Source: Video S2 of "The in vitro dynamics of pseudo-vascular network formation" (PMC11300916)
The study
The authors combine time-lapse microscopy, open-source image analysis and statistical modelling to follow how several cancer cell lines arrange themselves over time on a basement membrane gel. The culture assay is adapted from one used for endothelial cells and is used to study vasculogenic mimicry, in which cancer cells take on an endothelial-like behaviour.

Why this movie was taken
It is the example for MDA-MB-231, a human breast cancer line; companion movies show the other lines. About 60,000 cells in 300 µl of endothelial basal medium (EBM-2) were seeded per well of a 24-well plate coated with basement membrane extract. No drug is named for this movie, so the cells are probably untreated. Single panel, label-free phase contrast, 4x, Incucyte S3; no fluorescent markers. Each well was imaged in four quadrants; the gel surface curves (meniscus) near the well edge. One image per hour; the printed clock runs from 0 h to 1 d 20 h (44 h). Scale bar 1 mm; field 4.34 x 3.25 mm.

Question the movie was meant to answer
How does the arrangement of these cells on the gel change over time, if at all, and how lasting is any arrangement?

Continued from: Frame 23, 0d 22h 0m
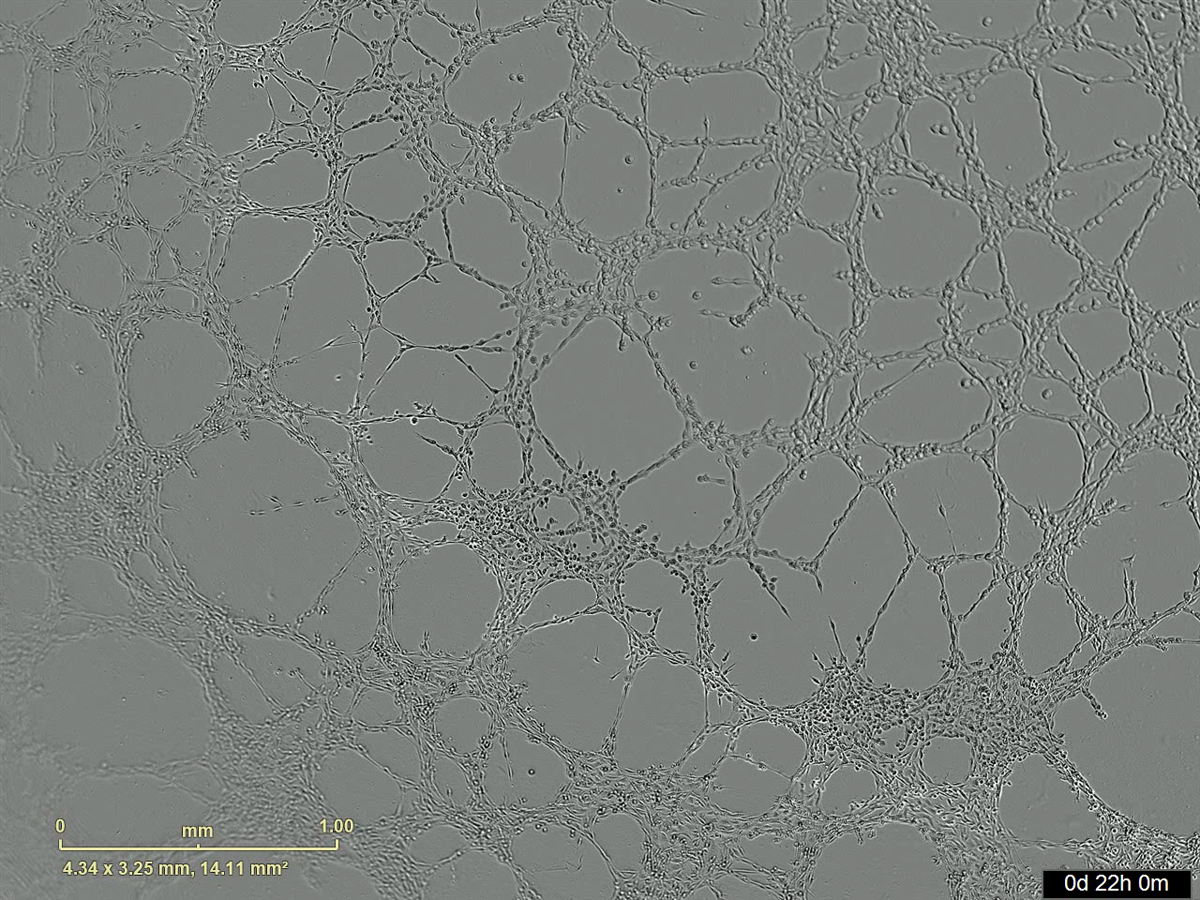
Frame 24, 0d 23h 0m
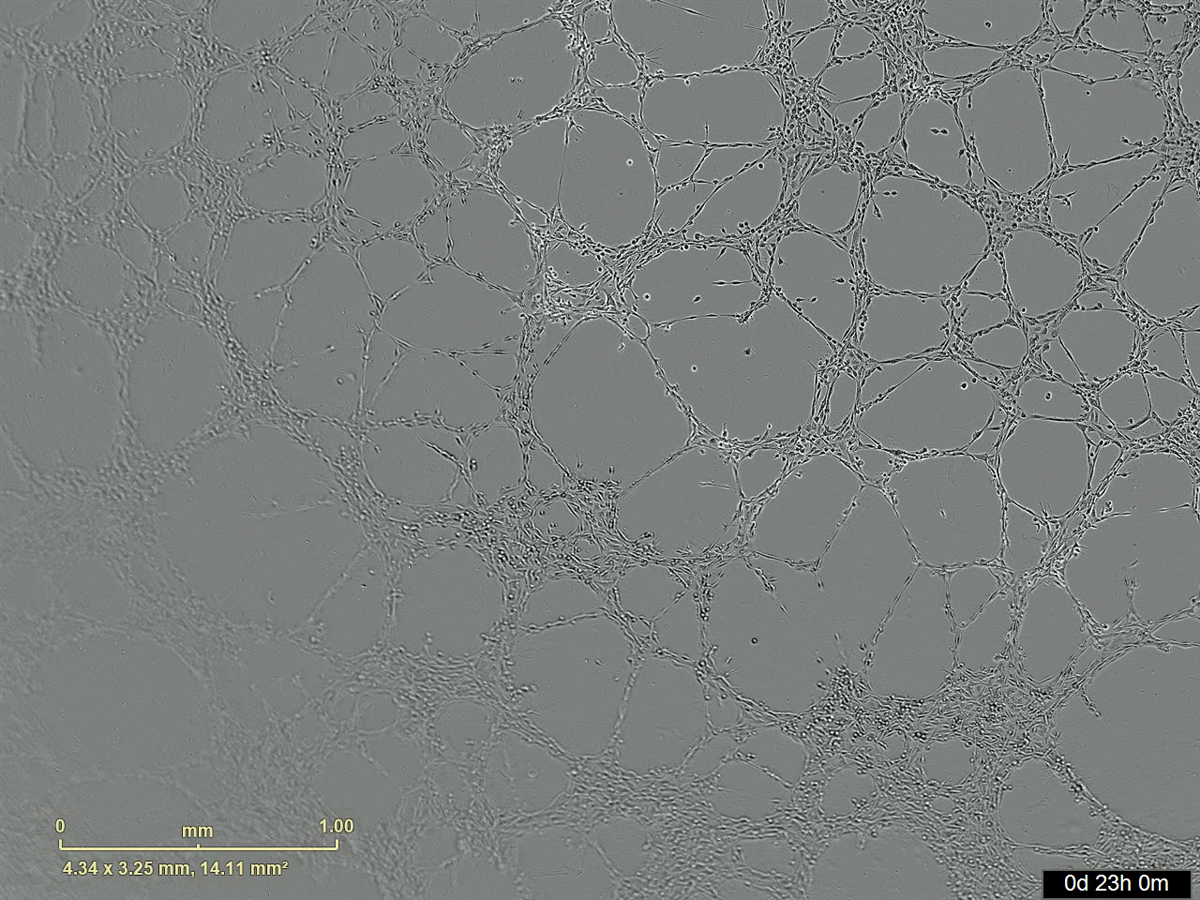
The network is still gaining links as well as losing them. Cells have now bridged the upper part of the large central mesh that holds the stranded round cells. At 22 h, short outgrowths from facing cords left a gap of roughly 0.1 mm; at 23 h, a thin, single-file strand of spindle cells runs across it. Cells at both tips probably elongated or crawled until they met, then held contact, although blur at 22 h may have hidden a very fine process already spanning the gap. This supports the probing-tip idea: the bridge grew from outgrowths anchored in cords, both present for hours beforehand. The three remaining stragglers are not its source, but the one nearest the left cord has moved closer again and is now only about 0.1 mm from where the others began this drift inward; the other two keep their places.

Elsewhere the thick cords and main nodes keep their positions, so this is local rewiring of a stable framework. With focus restored in the middle and right of the field, the cells are slender spindles again, confirming that the rounded look at 22 h was optical. Cells toward the blurred gel edge cannot be judged.

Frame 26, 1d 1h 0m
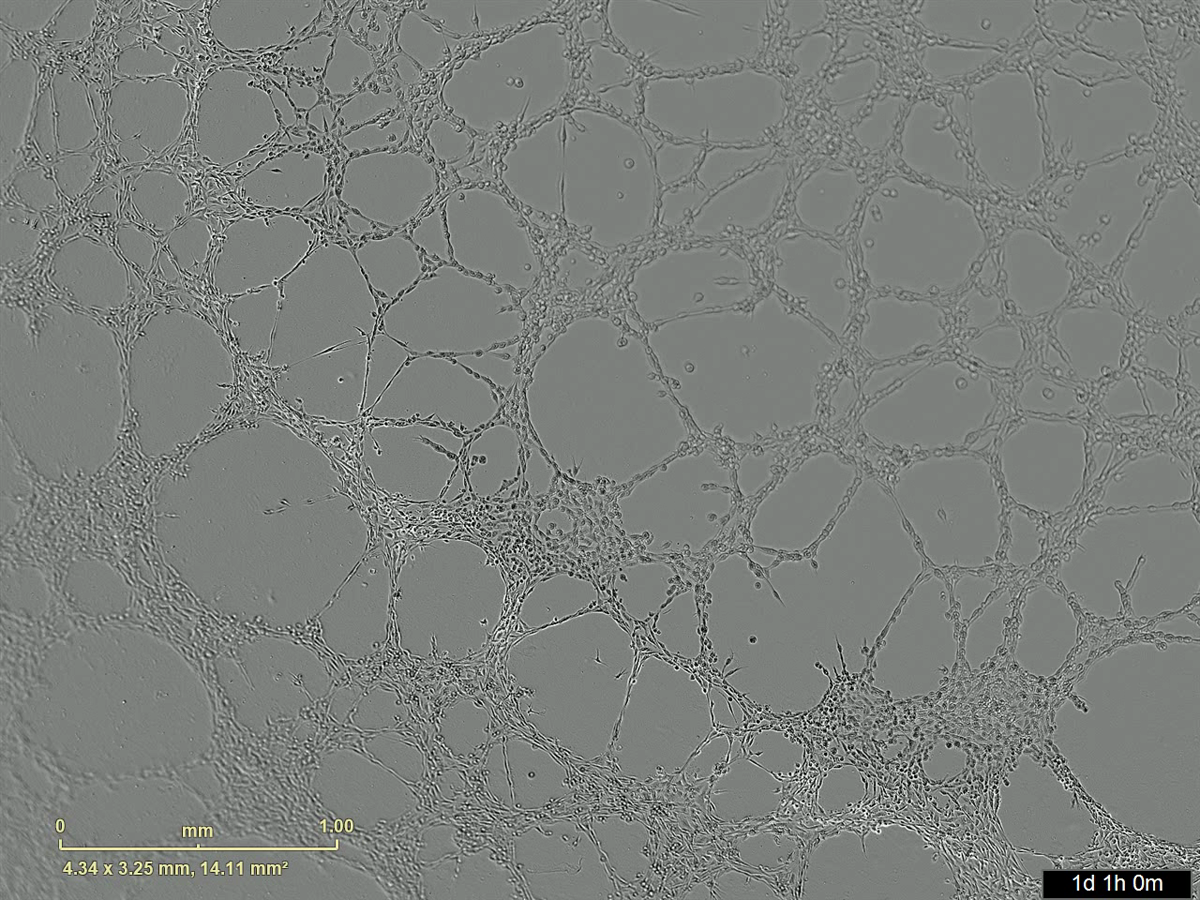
The network holds through these two hours, and its newest link is lasting. The bridge across the upper part of the large central mesh, first continuous at 23 h, still joins both cords at 25 h, so its cells probably formed load-bearing adhesions at each end rather than a brief touch. The straggler that had been nearing this mesh's left cord has now reached it, so gathering of loose cells continues. In the mesh above and left, a fine strand nearly 0.4 mm long also persists: two spindle-shaped bodies, one near each end, are joined by a long, thin process, suggesting that two stretched cells can hold a link. The thick cords and major nodes keep their positions.

The focal plane has moved toward the gel edge, so the rounded, beaded cells in the middle and right are again optical. Now resolved, the cells nearer the edge form broad bands around smooth openings roughly 0.7-0.8 mm wide, larger than most central meshes. The biggest was already about 0.7 mm wide at 14 h, after losing the strand that crossed it at 8 h, while another nearer the edge has grown from about 0.5 mm. Cells there are probably merging and enlarging meshes as they withdraw into bands.

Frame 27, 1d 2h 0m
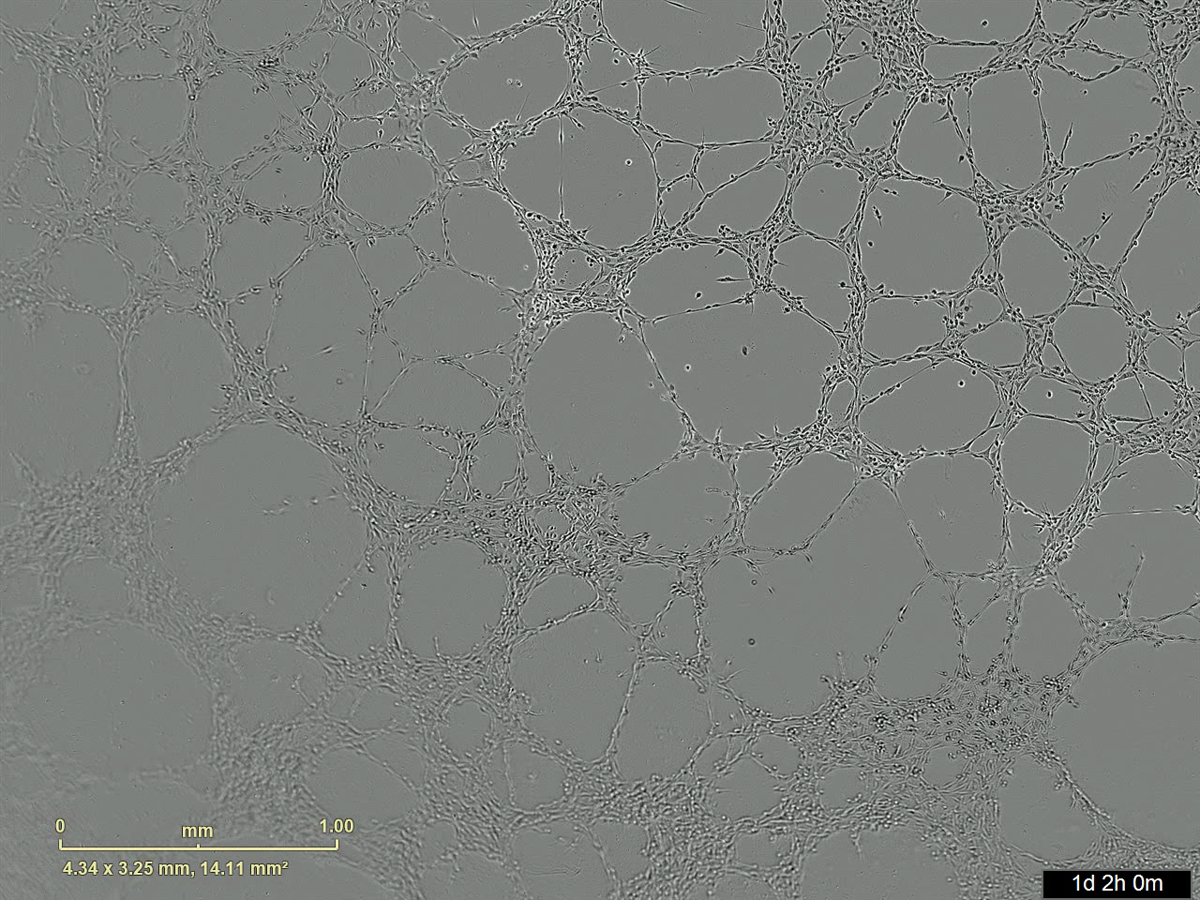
The cells keep the framework unchanged this hour, and I see no link that clearly breaks or forms. The bridge across the upper part of the central mesh still joins both cords. In the mesh above and left of it, the fine strand also holds, but its two spindle-shaped bodies sit near opposite ends and only a hair-thin process joins them across the middle. Such a link probably depends on very few contacts, so it should be among the first to fail if either cell lets go.

In the mesh two openings left of the central one, a single stretched spindle cell linked the two bordering cords at 25 h. Its body has hardly moved at 26 h, but the focal plane has left this area and its fine processes fade into blur, so its attachments cannot be judged; the steady body position argues against release, because a contractile cell that let go would be expected to shorten toward its remaining anchor.

Cells in the middle and right again resolve as spindles, so their beaded look at 25 h was optical. The thick cords and major nodes keep their positions.

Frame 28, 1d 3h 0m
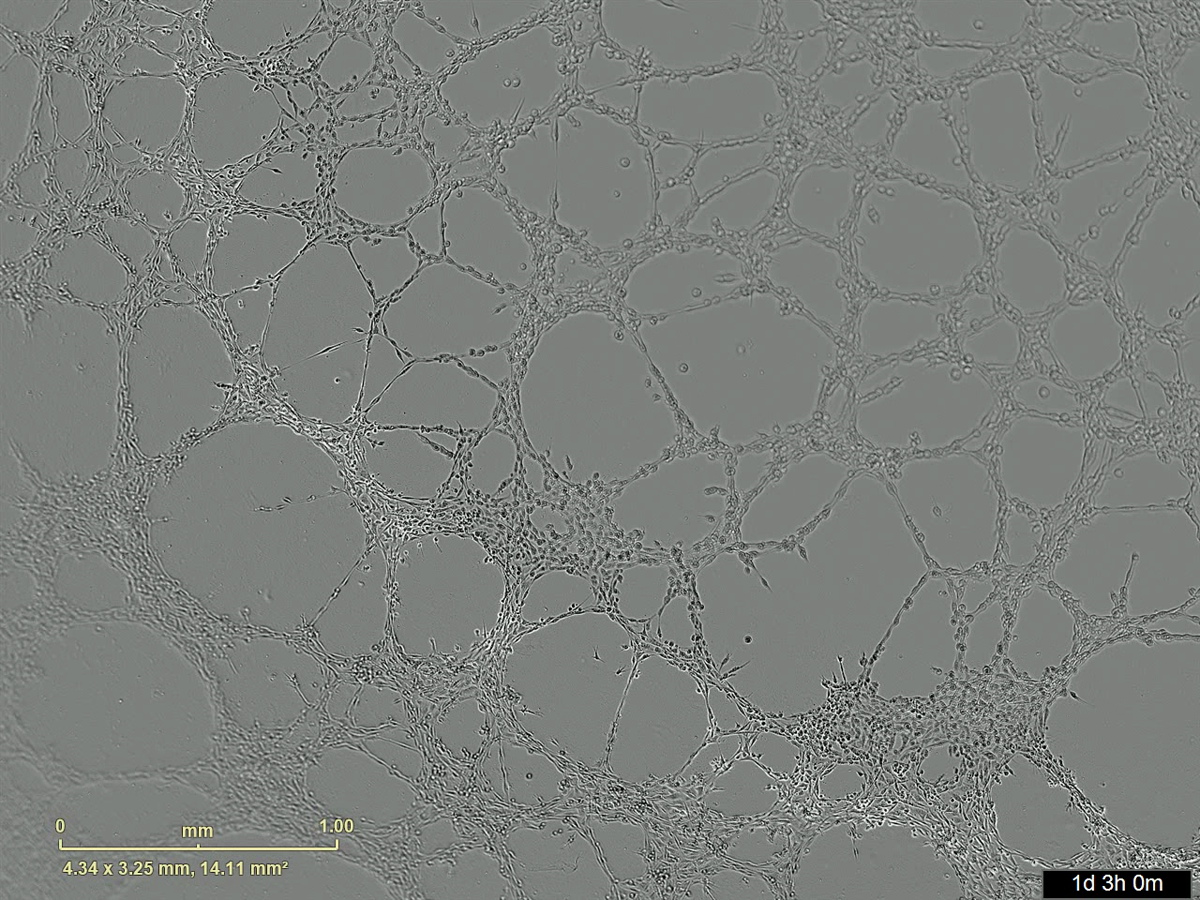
The network holds through this hour, and focus near the left shows how far one cell can stretch. In the mesh two openings left of the large central one, a spindle cell with an almost unmoved body sends long, thin processes to both bordering cords, its far end forked as it was at 22 and 25 h. One stretched cell can therefore hold a gap of about 0.3 mm for at least five hours, and its fading at 26 h was optical.

In the large opening below and left of it, a file of several cells roughly 0.3 mm long is attached to the dense cord at one end and free at the other. A strand crossed this opening at 8 h and had become free-ended outgrowths by 14 h, and the file itself was already there at 22 h. It is thus probably an arm that outlived a lost bridge and keeps probing from its anchored end, rather than a new bridge about to form.

The bridge across the central mesh persists. The beaded cells there and farther right are again a focus effect.

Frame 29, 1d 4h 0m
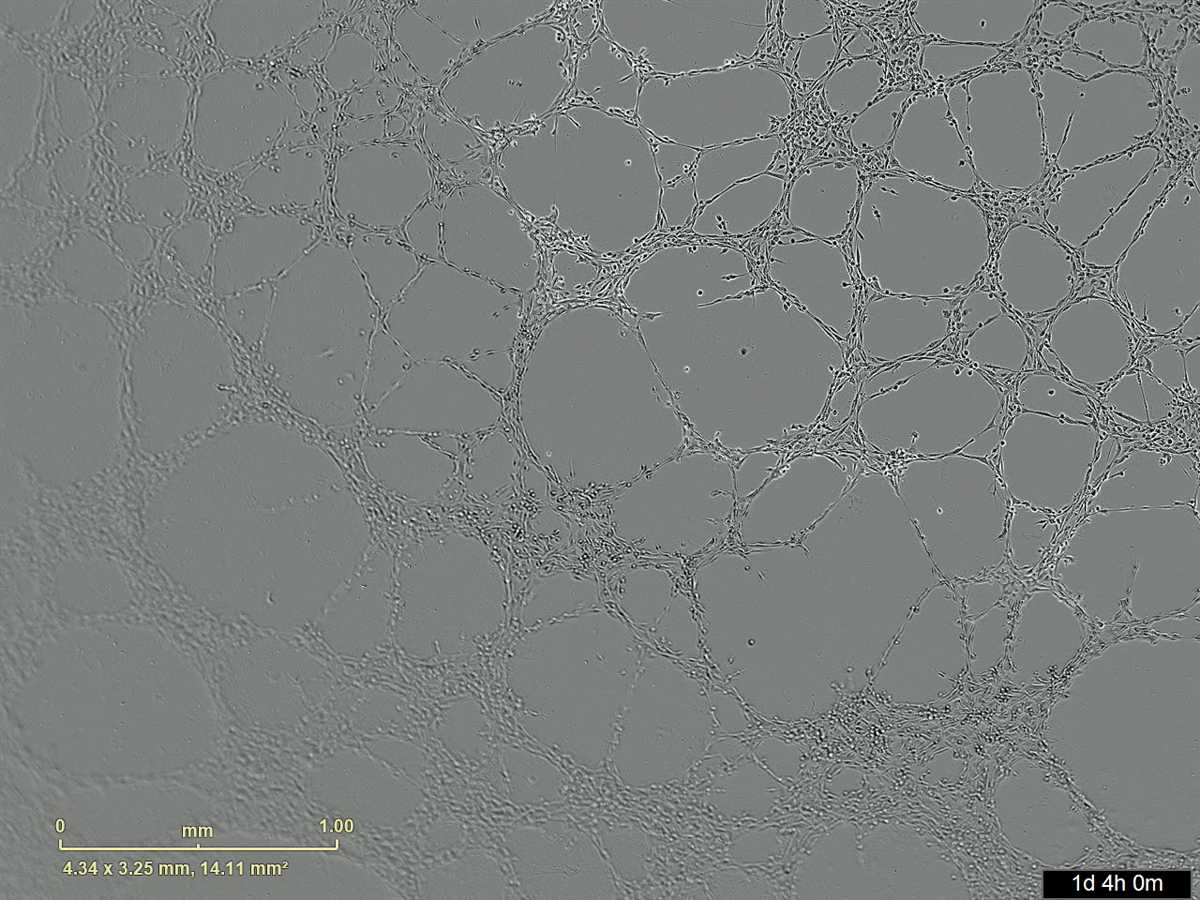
The framework holds, but the cells seem to have lost the bridge across the upper part of the large central mesh. It was traceable as a strand at 27 h. At 28 h, in sharper focus, a short outgrowth from the left cord and a longer spindle-cell strand from the right cord end about 0.15 mm apart. Cells probably lost end-to-end contact and drew back, reversing the join first seen at 23 h. The 27 h blur may have hidden an earlier break, and an extremely fine process could still cross, so later frames must confirm this. If real, the link lasted roughly four hours, and my claim of lasting load-bearing contacts was too strong.

Cells right of centre are slender spindles again, so their beaded look was optical. Blur now hides the fine processes of the single spindle cell two openings to the left, so their fading is not evidence of detachment. Thick cords, major nodes and an isolated round cell in the central mesh keep their places.

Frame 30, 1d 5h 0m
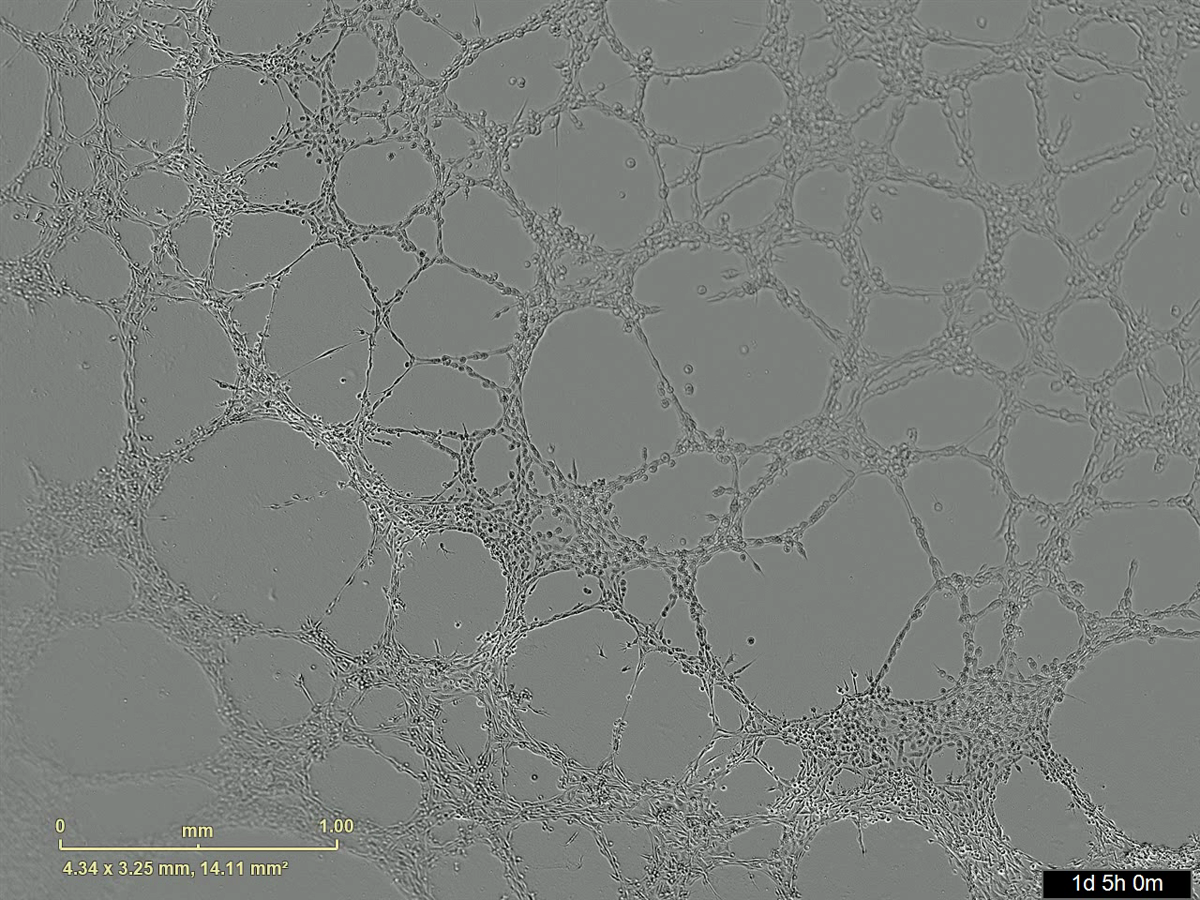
The network holds its framework this hour, and the cells again show how far one of them can stretch. Two openings left of the large central mesh, the single spindle cell still sends fine processes toward both bordering cords, so it has probably kept its adhesions and its fading at 28 h was optical. The strands around it are continuous too, with no sign of spreading breakdown.

The lost link across the upper central mesh has not re-formed: stubs from both cords remain separated, which supports the break, although softer focus there could still hide a fine process.

The file of cells in the opening below and left now resolves as loosely spaced cells in a line, with a small gap at the dense cord. Its anchorage looks weak at best, so it is now more likely a bridge remnant, or cells leaving in file, than a firmly held outgrowth.

Beside the central mesh's left border, a rounded cell now lies about 0.05 mm out in the opening, below the straggler that has been there since early on. It was not there at 28 h, when a small cell cluster sat on the border next to it, so it has probably just come off the cord. The beaded look right of centre is optical.

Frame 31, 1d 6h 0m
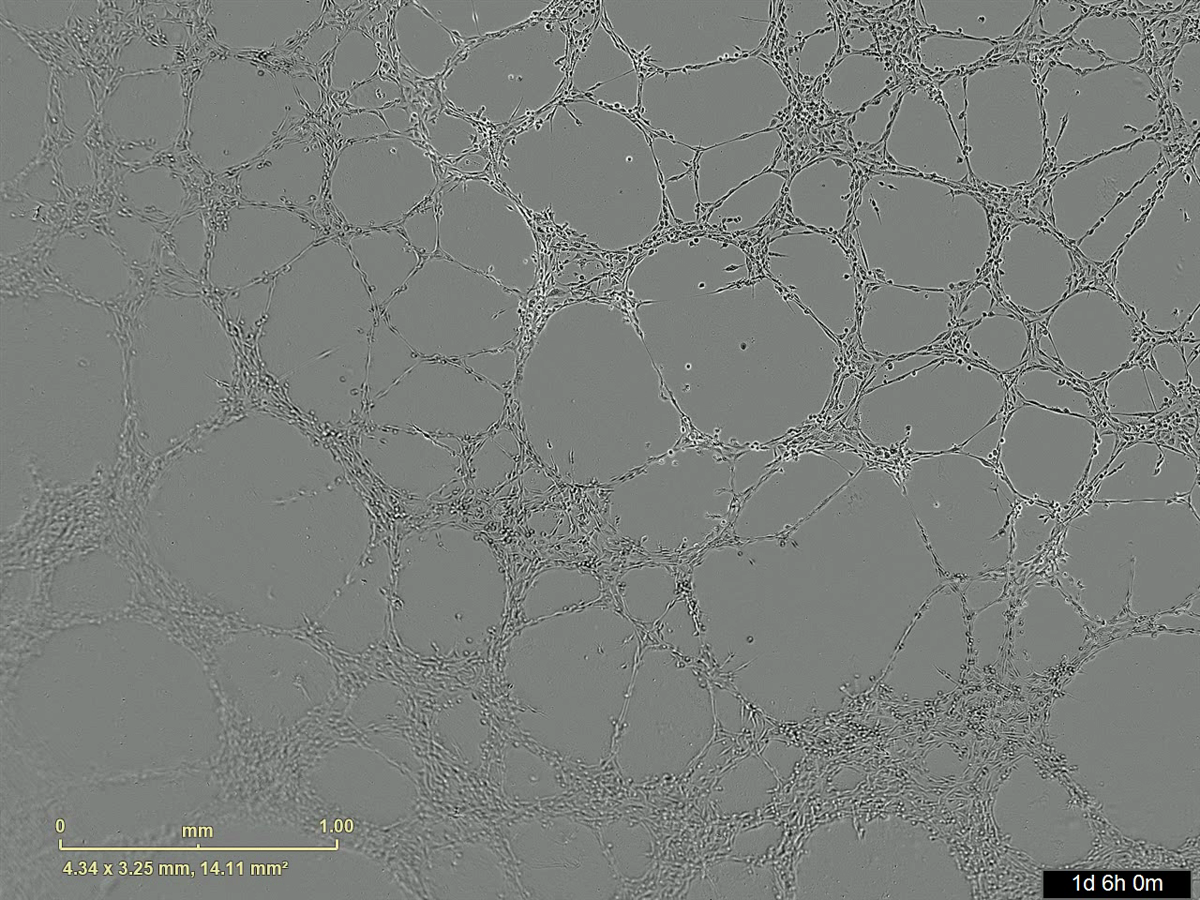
The cells keep the main framework but lose another slender link this hour. In the mesh above and left of the large central one, the strand nearly 0.4 mm long, which had thinned to a hair-like process between two cell bodies by 28 h, has parted: at 30 h only a short process hangs from the upper cord and the lower cell has drawn into its node. Thinning before release suggests that the cells pulled apart faster than the process could hold, though either may simply have crawled away.

Across the upper central mesh the broken bridge is not a clean gap. With that region sharp, the cell bodies of the two stubs lie roughly 0.2 mm apart, but each sends a fine, tapering process along the old line, leaving about 0.1 mm with at most a faint trace between. The cells are still reaching toward each other, or have not fully let go.

The slender strand forming that mesh's left border still joins its two nodes. The cell that came off it at 29 h now has short, spiky processes, so it is alive or at least adherent. Right of centre, cells are slender spindles again. Blur hides the processes of the stretched cell farther left.

